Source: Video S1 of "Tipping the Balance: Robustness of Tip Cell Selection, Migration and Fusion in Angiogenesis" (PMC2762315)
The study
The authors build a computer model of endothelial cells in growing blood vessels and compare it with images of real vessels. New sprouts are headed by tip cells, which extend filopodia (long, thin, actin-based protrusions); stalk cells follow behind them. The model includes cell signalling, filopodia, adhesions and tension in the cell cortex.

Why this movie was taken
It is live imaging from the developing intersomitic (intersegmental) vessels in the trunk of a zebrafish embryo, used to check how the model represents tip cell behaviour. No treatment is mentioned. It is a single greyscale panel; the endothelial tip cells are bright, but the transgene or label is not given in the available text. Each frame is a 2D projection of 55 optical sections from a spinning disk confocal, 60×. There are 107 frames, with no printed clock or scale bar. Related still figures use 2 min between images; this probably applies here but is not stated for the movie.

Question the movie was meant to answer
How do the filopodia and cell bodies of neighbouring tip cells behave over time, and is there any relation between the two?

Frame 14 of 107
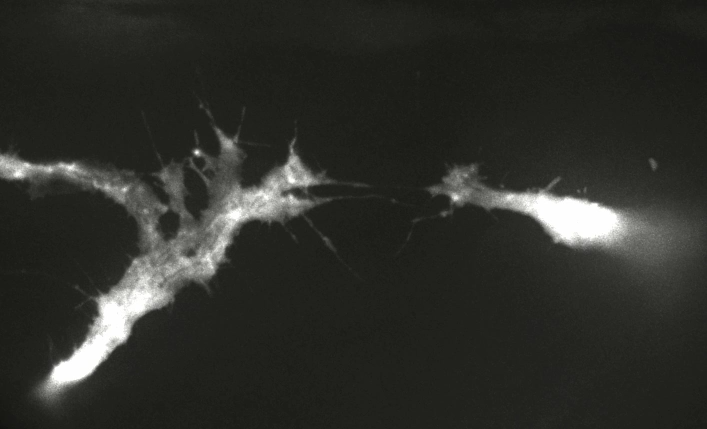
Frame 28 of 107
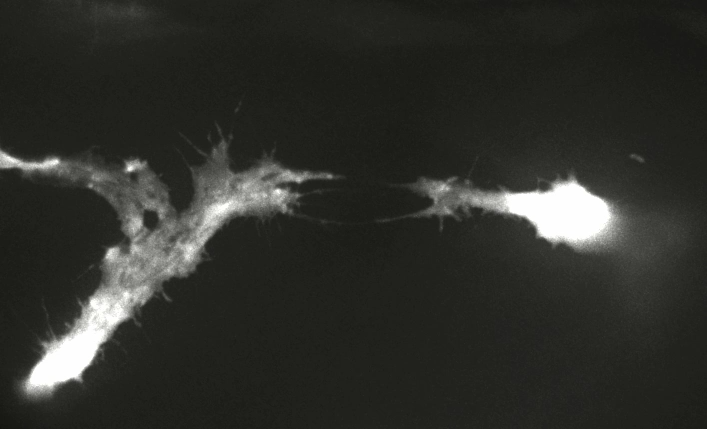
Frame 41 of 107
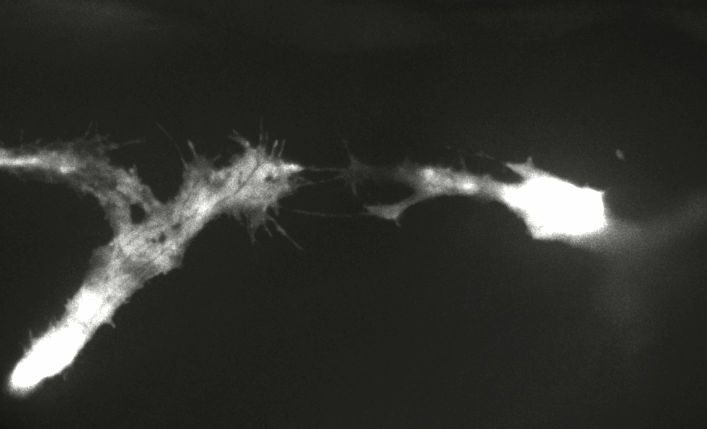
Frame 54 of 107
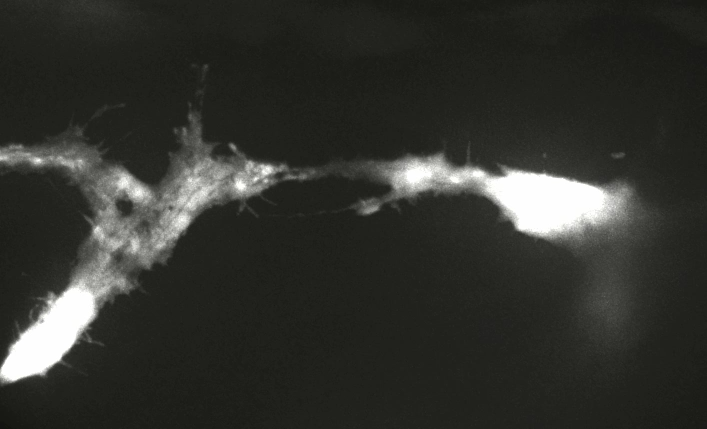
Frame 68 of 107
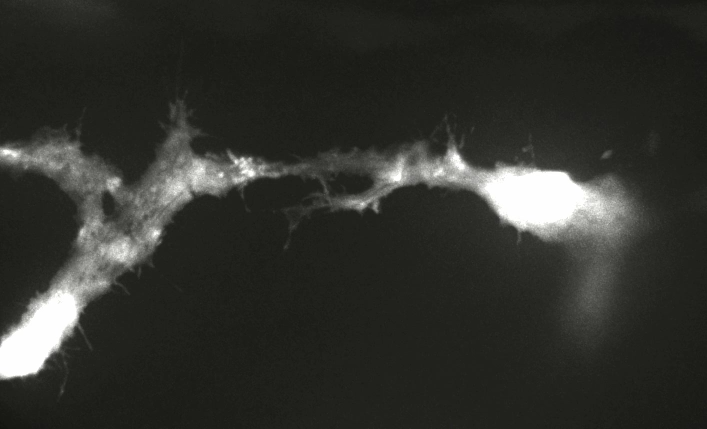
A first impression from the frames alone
The two tip cells may take turns being the more protrusive partner. Seen: around frames 25-31 the neighbour's fan is ragged and branched while the forked front is tapered with few long processes. Around frames 34-43 the forked front becomes compact and spiky while the neighbour carries smoother, thicker arms. Around frames 46-54 the forked front loses most filopodia, and by frames 55-68 the neighbour has a branched ventral arm and dorsal filopodia along its neck. Known: Dll4-Notch lateral inhibition can produce alternating states in touching cells. Inference: filopodial contact might couple the cells so that activity alternates. The sequence has only about two swings in one pair and could be chance, and the late ventral probes (frames 91-97) appear in both cells together, which argues against strict alternation.

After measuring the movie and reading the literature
No clear turn-taking between meeting vessel tips
In one pair of blood-vessel tips growing towards each other in a zebrafish embryo, the filopodia do not alternate in the way first suggested; there is one lasting reversal, in which one tip's front becomes sparse after the two join and later recovers.

Two intersegmental vessel tips in one zebrafish embryo meet and join. Do they take turns at being the more protrusive cell? The decisive tests, many pairs and a Notch readout or block, cannot be run on one movie. One test that could be run came out partly against my reading: in frames 1-48 the neighbour has few filopodia about 18 minutes after the forked front has many (r = -0.67, p 0.0025-0.01). This comes mostly from frames 1-24, before the claimed window, does not appear in filopodial counts, and is gone in frames 25-68. It is about one cycle among 12 such tests. I leave it open.

The first reader's description is partly right. The ragged fan at 25-31, the spiky forked front at 34-43 and the neighbour's branched arm at 55-68 are there. But the forked front is not the quieter partner at 25-31 (136 against 104 px of filopodia), and it does not lose most of its filopodia until frames 53-54. It leads through most of frames 1-54; the only lasting reversal follows (39/91, 19/70, 4/67), and by 89-97 both are active (88/81). At the same moment the two are uncorrelated in 25-68 (r = -0.11, p 0.60), under seven settings, and changes of leader are as frequent as chance (4 against 4.8).

The reversal is one event. A lasting bridge appears at frame 44, and about 20 minutes later the forked front becomes sparse until frame 88. Allowing for the neighbour's longer edge, the two are equal at 55-68 and differ only at 69-88. The forked sprout's dorsal spur keeps some filopodia, but it falls from 71 to 37 px at the same time and had an equally large step at frame 16, so I cannot say that the change is purely local or due to joining. Loss of a free leading edge is a plausible, untested cause. Stage jitter every 13 minutes does not match it.

The source paper predicts in simulation that one fusing tip is inhibited (Figs 4, 5, Video S2). Its live imaging is used for contact timing and veil advance (Fig. 10, S6, S7, Text S4). It gives no count per partner. Out-of-phase Dll4 fluctuation between endothelial cells is known in other systems (PMC4894757).

Conclusion: sustained turn-taking is not supported in this pair. What is left is one temporary, one-sided quieting after joining (1 of 1 event), of modest interest.

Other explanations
1. Contact-coupled alternation (first reader's Dll4-Notch idea): for, lagged opposition in 1-48, mainly in the first-contact period 1-24; against, absent in root counts, 25-68 and 43-82, one cycle only, and no Notch readout. 10%.
2. One-off inhibition of one fusing partner, as simulated in the paper: for, order of events matches Video S2; against, F restarts at 89, whereas the S2 loser stays inhibited to the end; the spur keeps some filopodia. 10%.
3. Sprout-wide or tissue-wide change, not joining: for, spur dips with F (71 to 37 px) and had an equal step at frame 16; late probes appear in both cells; spur-N raw r = +0.31 in 1-82 (p 0.013; +0.23, p 0.06 detrended); against, the spur only returns to its 25-43 level (32-52 px), while F falls nearly to zero. 15%.
4. Measurement artefact: jitter, body widening, boundary placement. Against, F's drop survives seven settings and +/-20 px and is visible by eye. Near-zero at 83-88 is exaggerated, since short fringes remain. 5% for the drop itself.
Rivals 2-4 concern the reversal and are not exclusive of the 70% above.

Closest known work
Nearest, opened: PMC2762315, the source: one of two fusing tips is inhibited in simulation. Same: one partner loses filopodia after joining. Differs: simulated and lasting; here one pair, temporary, no Notch readout. Left as new: only the in vivo counts for one event.
PMC4894757 (opened, keyword passages): Dll4 fluctuates in single endothelial cells with differing phases; mouse retina and embryoid bodies, not filopodia at fusion.
PMC7934951 (opened, keyword passages): filopodia speed up Notch tip selection; says how filopodia help fusion is unclear.
PMC6557217 (opened, keyword passages): filopodial conglomerates before fusion, fixed CNS tissue.
PMC7387577 (opened, keyword passages): review; filopodia needed for tip anastomosis, dispensable for migration.
PMC8977097 (opened; the keyword search returned only references): anastomosis and Svep1.
PMC12702683, PMC6119192: search abstracts only, not opened; tip protrusion phases and oscillating junctional lamellipodia. No search found alternating filopodia during fusion; Lenard et al. 2013, cited in PMC7934951 as a study of anastomosis, was not read.

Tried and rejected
First segmentation returned nothing and was replaced. Background-speck tracking failed late, so regions were keyed by hand. My earlier statement that the quieting spares the spur was tested and narrowed: the spur keeps some filopodia but also falls. My earlier dismissal of lagged correlations was tested against a null: frames 1-48 give r = -0.67 at +9 (p 0.0025-0.01), 1-82 give -0.40 (p 0.07), 25-68 nothing. Kept as unexplained and not as evidence of turn-taking, because it is one cycle, length only, and one of 12 measure-by-window tests. Notch readout, Notch block and non-touching sprout pairs could not be tested.

